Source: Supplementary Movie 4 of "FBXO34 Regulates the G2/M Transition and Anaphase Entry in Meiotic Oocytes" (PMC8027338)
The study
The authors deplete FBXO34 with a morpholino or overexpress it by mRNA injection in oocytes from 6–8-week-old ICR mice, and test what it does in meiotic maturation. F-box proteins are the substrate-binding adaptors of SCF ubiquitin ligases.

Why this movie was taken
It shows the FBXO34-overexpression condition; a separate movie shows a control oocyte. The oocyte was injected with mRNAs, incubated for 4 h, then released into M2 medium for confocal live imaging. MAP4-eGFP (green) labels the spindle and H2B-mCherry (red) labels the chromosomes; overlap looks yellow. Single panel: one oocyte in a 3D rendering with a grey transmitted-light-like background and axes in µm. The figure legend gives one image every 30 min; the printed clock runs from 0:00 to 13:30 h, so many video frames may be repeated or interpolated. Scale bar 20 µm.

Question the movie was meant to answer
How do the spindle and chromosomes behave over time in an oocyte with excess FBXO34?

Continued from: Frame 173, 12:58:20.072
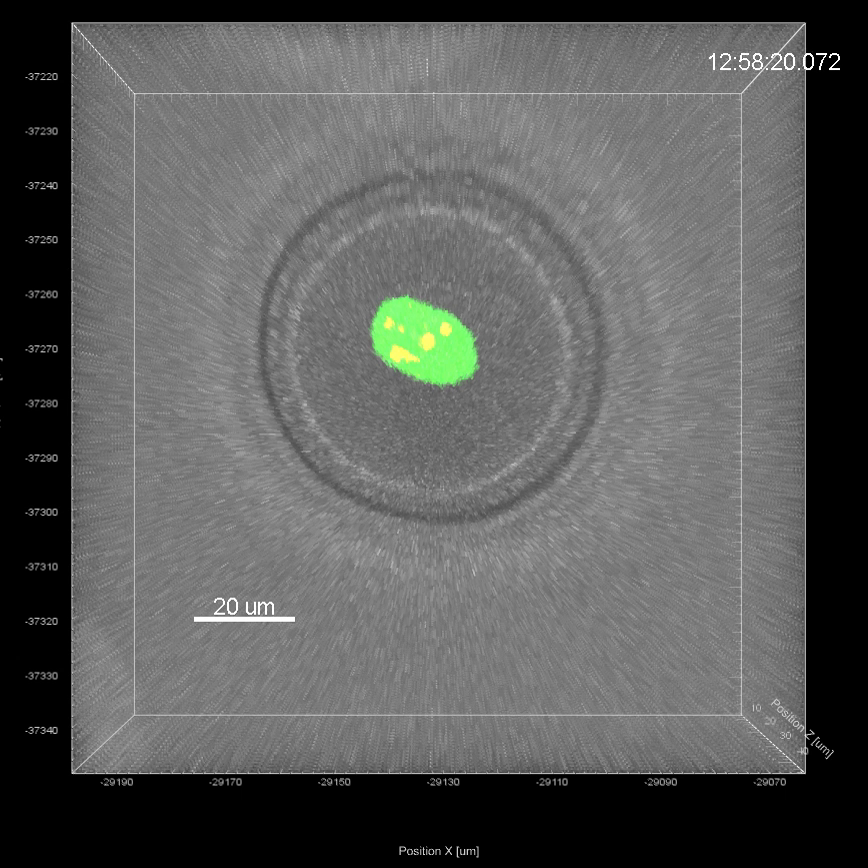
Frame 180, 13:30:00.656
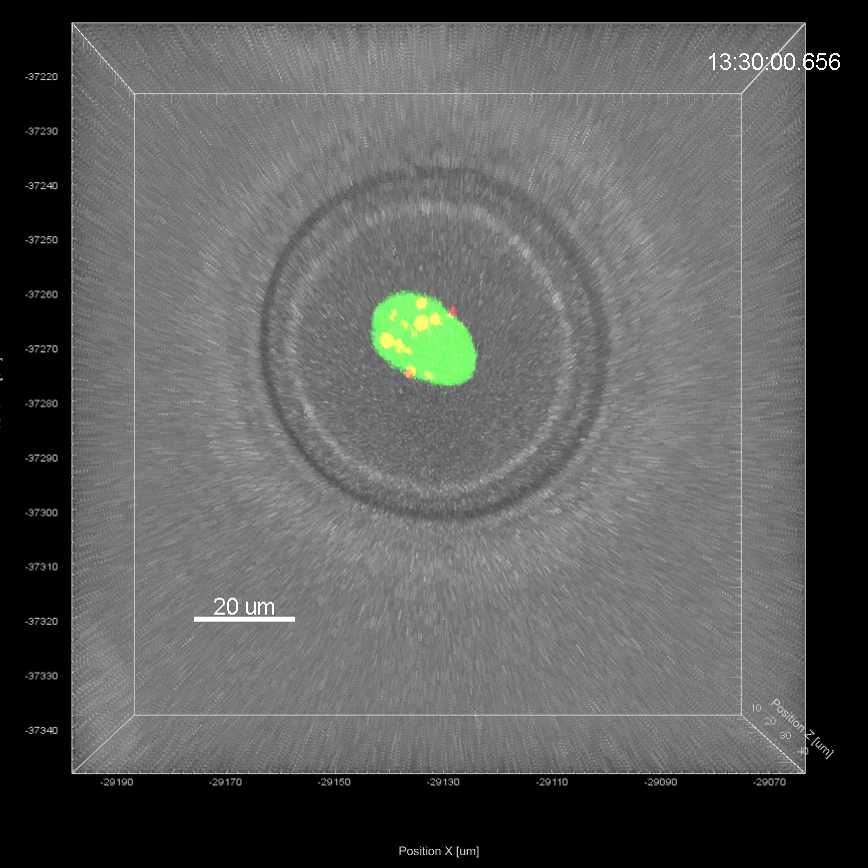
The oocyte ends the movie in a prometaphase I-like state, with its bivalents still scattered and now reaching both flanks of the spindle. At the 13:02 update, H2B-mCherry foci appear at both flanks. By 13:30 about ten foci are spread over roughly 13 µm of the spindle axis, little more than at 12:31, mostly in one half, leaving the opposite end empty. Kinetochore attachments are probably too unstable to hold an equatorial balance. The return of more chromatin supports my view that it was hidden at 12:31 rather than lost, so the added foci may be newly exposed bivalents rather than further scattering.

The MAP4-eGFP spindle remains bipolar, about 22–23 µm long and near the cell centre, despite a slight further turn. Two separating chromosome sets and a polar body are still absent.

About twelve hours after probable nuclear breakdown, this suggests a long delay or arrest before anaphase I; the control oocyte filmed in the same study had separated its chromosomes about nine hours into its own clock. Unaligned bivalents could keep the assembly checkpoint restraining APC/C, so that cyclin B1 and securin persist. Excess FBXO34 might destabilise an attachment or checkpoint regulator through SCF, but imaging stress or overexpressed MAP4 could also contribute. More oocytes of both kinds and cyclin B1 or checkpoint measurements would separate these.

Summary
The oocyte resumes meiosis and builds a spindle, but never visibly separates its homologous chromosomes. Nucleolar loss and chromatin redistribution between 1:17 and 1:30 indicate probable nuclear envelope breakdown, consistent with CDK1 activation. MAP4-marked microtubules assemble around the chromosomes from about 2:02. In mouse oocytes generally, acentriolar organising centres and chromatin-derived Ran-GTP drive this step. The microtubule ball grows and lengthens from 4:04, rounds up near 8:04, and re-elongates along a new axis into a bipolar, blunt-ended spindle about 22 µm long by 9:03–10:02.

Bivalents congress between 6:33 and 7:00 and form an almost continuous band by 8:08. The band opens into groups from 8:31, but the row stays narrow and swings round, until by 10:33 it lies across the new spindle axis. One bivalent strays near a spindle end at 10:02. By 11:00 chromatin is at its tightest along the spindle axis, about 7 µm. It then spreads to 9–10 µm at 11:32 and about 12–13 µm from 12:31 to 13:30, on a still-central spindle with no polar body. Kinetochore attachments are probably unstable by then. Unaligned bivalents could keep the assembly checkpoint active, restraining APC/C so that cyclin B1 and securin persist. The movie measures none of these regulators.

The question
With excess FBXO34, this oocyte assembles a bipolar spindle and nearly aligns its chromosomes, but does not keep them aligned and does not enter anaphase by 13:30. The movie answers the descriptive question clearly for one cell, and the causal question only partly. The frames from 7:00 to 11:00 show alignment and turning of the row, and 11:32 to 13:30 its loss without separation. The study's control oocyte forms a tight plate by about 6:34 on its own clock, said to start near breakdown, holds it while the spindle moves off centre, enters anaphase by 9:04 and then extrudes a polar body. The early pace of alignment here is not clearly slower. What differs is the outcome: about twelve hours after probable breakdown there is still no anaphase, so a long delay or arrest before anaphase I is likely. One cell of each kind cannot establish that FBXO34 is the cause; more oocytes, with checkpoint and cyclin B1 measurements, would.

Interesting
1. The bivalents align and then scatter from 11:32 while the spindle stays bipolar. This suggests that holding attachments, rather than microtubule assembly, is the weak step. Confidence is moderate: the spread grows along the spindle axis, which rotation about that axis cannot explain, but tilt in depth and 30-minute sampling could exaggerate it. Faster kinetochore tracking and cold-stable microtubule staining would test it. Mad2 staining and checkpoint inhibition with reversine would show whether the checkpoint holds the cell.

2. The spindle stays within about 4 µm of the cell centre throughout, whereas the control spindle moves from about 3 to 9 µm off centre before anaphase. Excess FBXO34 might affect actin-based positioning, or the cell may simply not reach that stage. Confidence is low to moderate, because this view could hide movement in depth. Measuring spindle-to-cortex distance in three dimensions, with actin and formin-2 imaging, would test it.

3. A peripheral MAP4 body about 4 µm across appears by 1:30, shifts inward and is gone by 3:01. It may be a cytoplasmic organising-centre aster that disassembles as the spindle forms. Confidence is low, because its depth relative to the cell surface is uncertain. Imaging pericentrin and a membrane marker from before breakdown in controls would test this.

